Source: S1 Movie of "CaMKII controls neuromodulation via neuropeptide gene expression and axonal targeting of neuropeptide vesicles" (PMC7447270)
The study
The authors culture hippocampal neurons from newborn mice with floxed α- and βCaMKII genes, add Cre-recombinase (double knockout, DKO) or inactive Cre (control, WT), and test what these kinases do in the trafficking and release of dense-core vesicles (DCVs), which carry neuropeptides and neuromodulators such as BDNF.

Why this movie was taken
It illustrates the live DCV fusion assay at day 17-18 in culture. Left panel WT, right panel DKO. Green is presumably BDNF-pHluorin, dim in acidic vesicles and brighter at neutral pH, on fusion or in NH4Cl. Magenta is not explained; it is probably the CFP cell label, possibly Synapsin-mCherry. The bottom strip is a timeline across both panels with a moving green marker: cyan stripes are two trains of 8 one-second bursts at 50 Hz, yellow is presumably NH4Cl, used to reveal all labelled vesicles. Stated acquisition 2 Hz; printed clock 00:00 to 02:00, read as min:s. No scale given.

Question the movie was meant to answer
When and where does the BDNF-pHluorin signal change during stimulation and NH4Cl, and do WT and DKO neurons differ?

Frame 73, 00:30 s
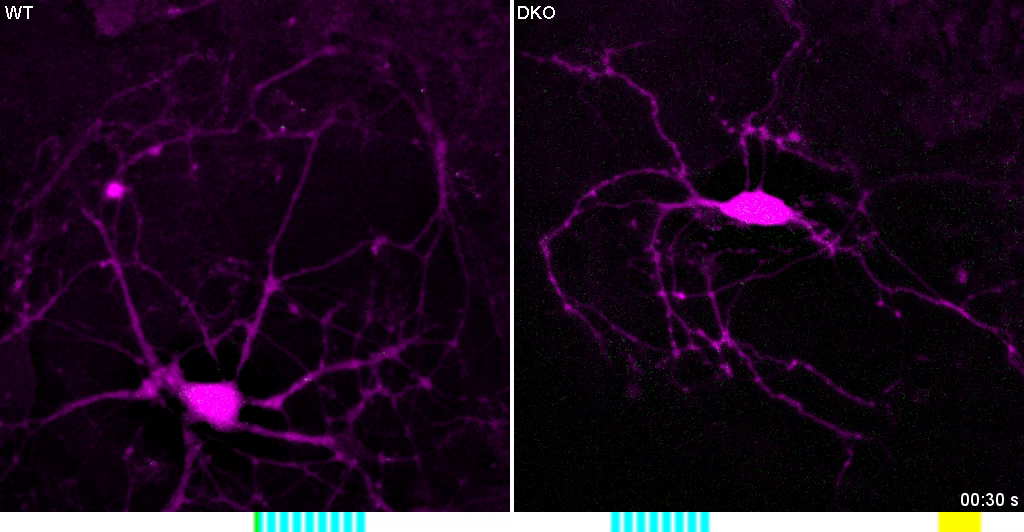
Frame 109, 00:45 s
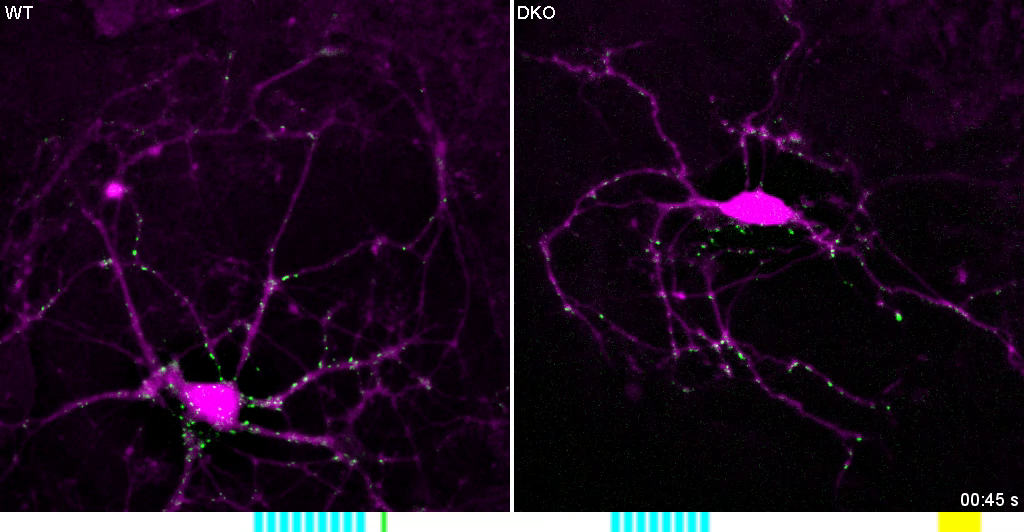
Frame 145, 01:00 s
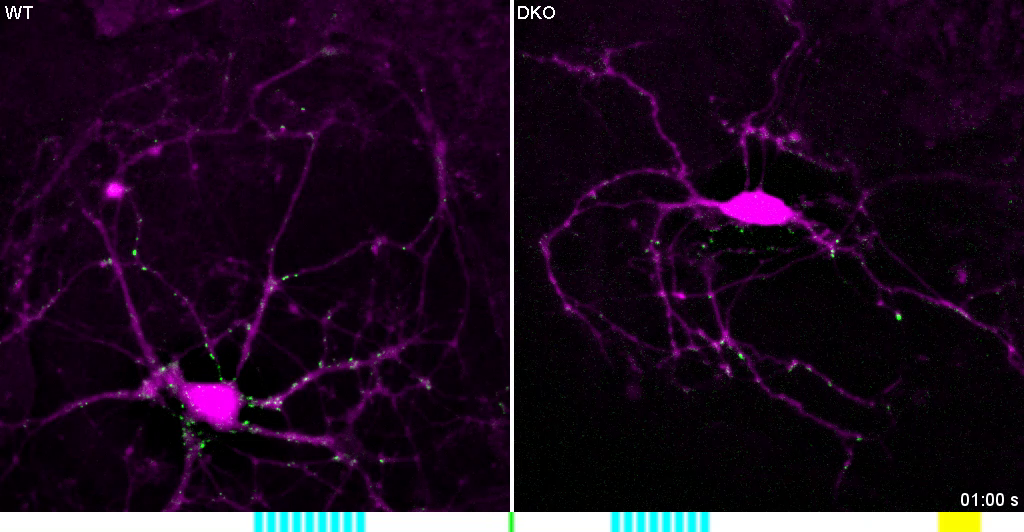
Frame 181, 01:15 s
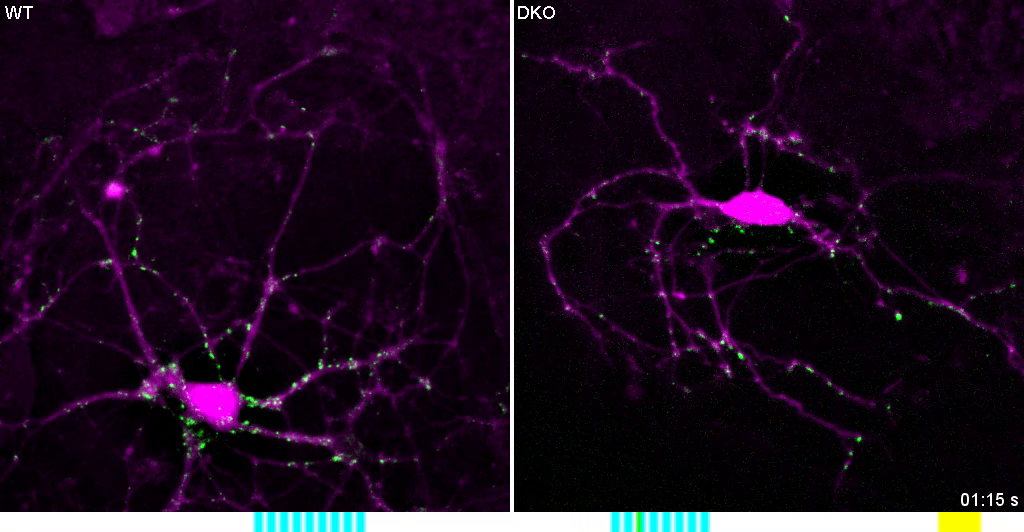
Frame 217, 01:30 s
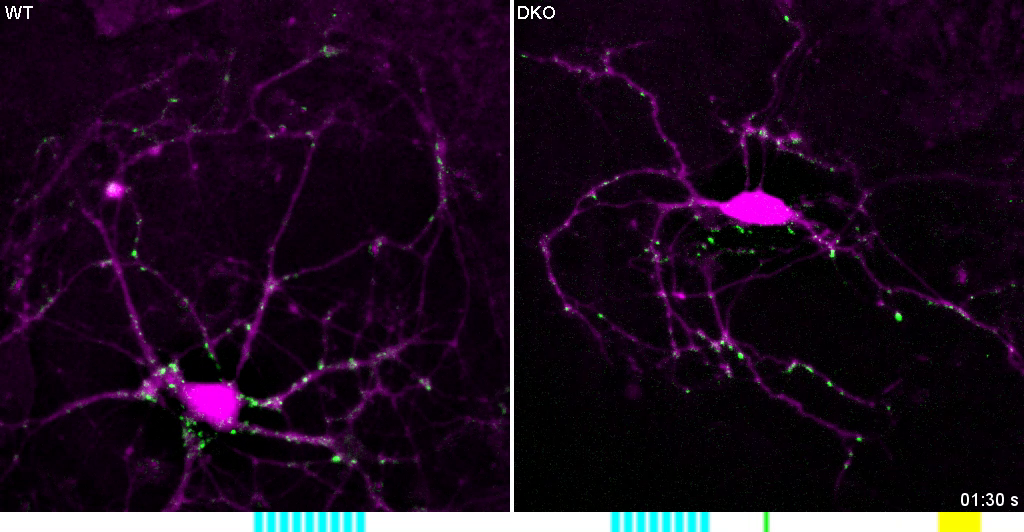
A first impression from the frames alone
DKO release falls less than its labelled pool, so its released fraction could be equal or higher. From my notes: DKO lights about 170 sites across both trains against about 225 in WT, but its NH4Cl-positive neurite area is only about a third of WT. Inference: losing α/β CaMKII may mainly reduce how many labelled vesicles are made, loaded with cargo or delivered, rather than each vesicle's chance of fusing. Taken at face value, the fraction would even be higher in DKO. WT saturation, different display scales and one cell per genotype keep this a hint.

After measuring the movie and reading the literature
Fewer vesicles, similar release odds without CaMKII
In this movie the one neuron lacking the kinase CaMKII releases from fewer spots but holds even fewer labelled neuropeptide vesicles, and the source paper already reports, from many neurons, that the vesicle store shrinks while the released share does not detectably change.

What cannot be tested comes first. The movie has one cell per genotype, so it cannot show a genotype effect; its NH4Cl frames saturate in WT, and focus in those frames cannot be separated from colour spill-over. The other two movies contain no pool measurement.

Within these limits the first reader saw correctly. At a threshold with 2 (WT) and 7 (DKO) false sites, both trains light 305 sites in WT and 210 in DKO. The NH4Cl response falls more: 41% of WT by brightness, 29-49% by area depending on threshold. The DKO fraction is thus equal or higher, but how much higher is soft. Site counts give 0.30 against 0.30 at a low threshold and 0.28 against 0.35 at a higher one. Brightness gives 4.0% against 6.1% in train 1, with overlapping within-cell intervals, and 3.4% against 7.3% in train 2, without overlap. My earlier ratio, 5.6% against 10.0%, was partly inflated: the same calculation on pre-stimulus frames yields about 1% in DKO and about 0.1% in WT. WT saturation works the other way (inference). The DKO cell shown also has the smaller arbor, although DKO neurites are longer on average in autaptic culture, so cell choice probably shapes the exact ratio.

The paper supplies the missing cells. DKO neurons hold 43% fewer NH4Cl-revealed vesicles (p = 0.0124), and their fused fraction, 5.6% against 6.83%, is not different (p = 0.3575). NPY-mCherry shows no significant difference either. The BDNF difference, if anything, runs opposite to 'higher', and non-significance does not prove equality. So 'equal' is compatible with the data and 'higher' is not supported.

The cause is untested in the movie. The paper finds fewer vesicles along neurites, less cargo mRNA and protein and fewer vesicles entering axons, though moving-vesicle density in axons was not significantly changed. Loading is mixed: reporter events are equally bright, endogenous puncta dimmer. Kinase rescue is shown in Fig 8: beta, not alpha, raises cargo, most clearly in its long-active form for BDNF.

The nearest independent case is tomosyn loss, with a smaller pool and an unchanged fraction near 8%; Rab10 knockdown lowers the fraction, so this kind of assay can detect a fusion defect.

Verdict: a sound reading, already a headline result of the source paper. What is left is a 1-versus-1-cell hint that population data do not support.

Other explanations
1) DKO releases a truly higher fraction. For: 1 of 1 DKO cells vs 1 WT, most clearly in train 2; WT saturation biases against it. Against: count fraction equal at threshold 8, train 1 intervals overlap, part of the excess is baseline noise; population BDNF fraction is numerically lower in DKO; NPY is numerically higher but n.s.. About 3%.
2) DKO releases a lower fraction, hidden by spread. For: Fig 2C curve. Against: n.s. in both reporters. About 7%.
3) Cell choice sets the exact ratio here. For: this DKO cell has the smaller visible arbor (skeleton 3,962 vs 5,715 px), although DKO neurites are longer on average in autaptic culture. About 70% as a contributor (inference); cannot explain the population deficit.
4) Display and threshold artefact. For: DKO baseline is noisier (0.80 vs 0.13), WT saturates, NH4Cl arrives in DKO about 2-3 frames earlier. Makes the fractions unreliable; does not reverse the pool deficit at any threshold used.
5) Acidification or promoter defect. Paper's baseline pHluorin and synapsin-promoter controls argue against.

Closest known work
Nearest: PMC7447270 (source, opened) - same assay and apparently the same cells, same conclusion from many neurons; left as new: nothing but a 1-versus-1-cell hint of a higher DKO fraction, which the paper's population data do not support.
PMC10495110 (opened, passages; tomosyn DKO): same pattern, NPY-pHluorin pool -28%, fraction about 8% in both; different gene.
PMC6187028 (opened, passages): DCV pool 1,400-18,000 scales with neurite length, release probability 1-6%; no CaMKII deletion in the passages read.
PMC11964448 (opened, passages; Rab10 knockdown): contrast, the released fraction itself falls.

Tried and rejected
Site counts at thresholds 4-6: 181-825 false DKO sites before stimulation. Raw NH4Cl maxima at threshold 6: over 2,000 in DKO from raised background, i.e. more than WT, against the pool deficit but noise. The 10.0% vs 5.6% ratio as evidence: withdrawn as an estimate because the maximum operation inflates DKO. NH4Cl washout windows: ratios rise to 44-50% in DKO and 11-14% in WT because the panels wash out at different times. Drift and repeated frames: none. Focus during NH4Cl: not resolvable.

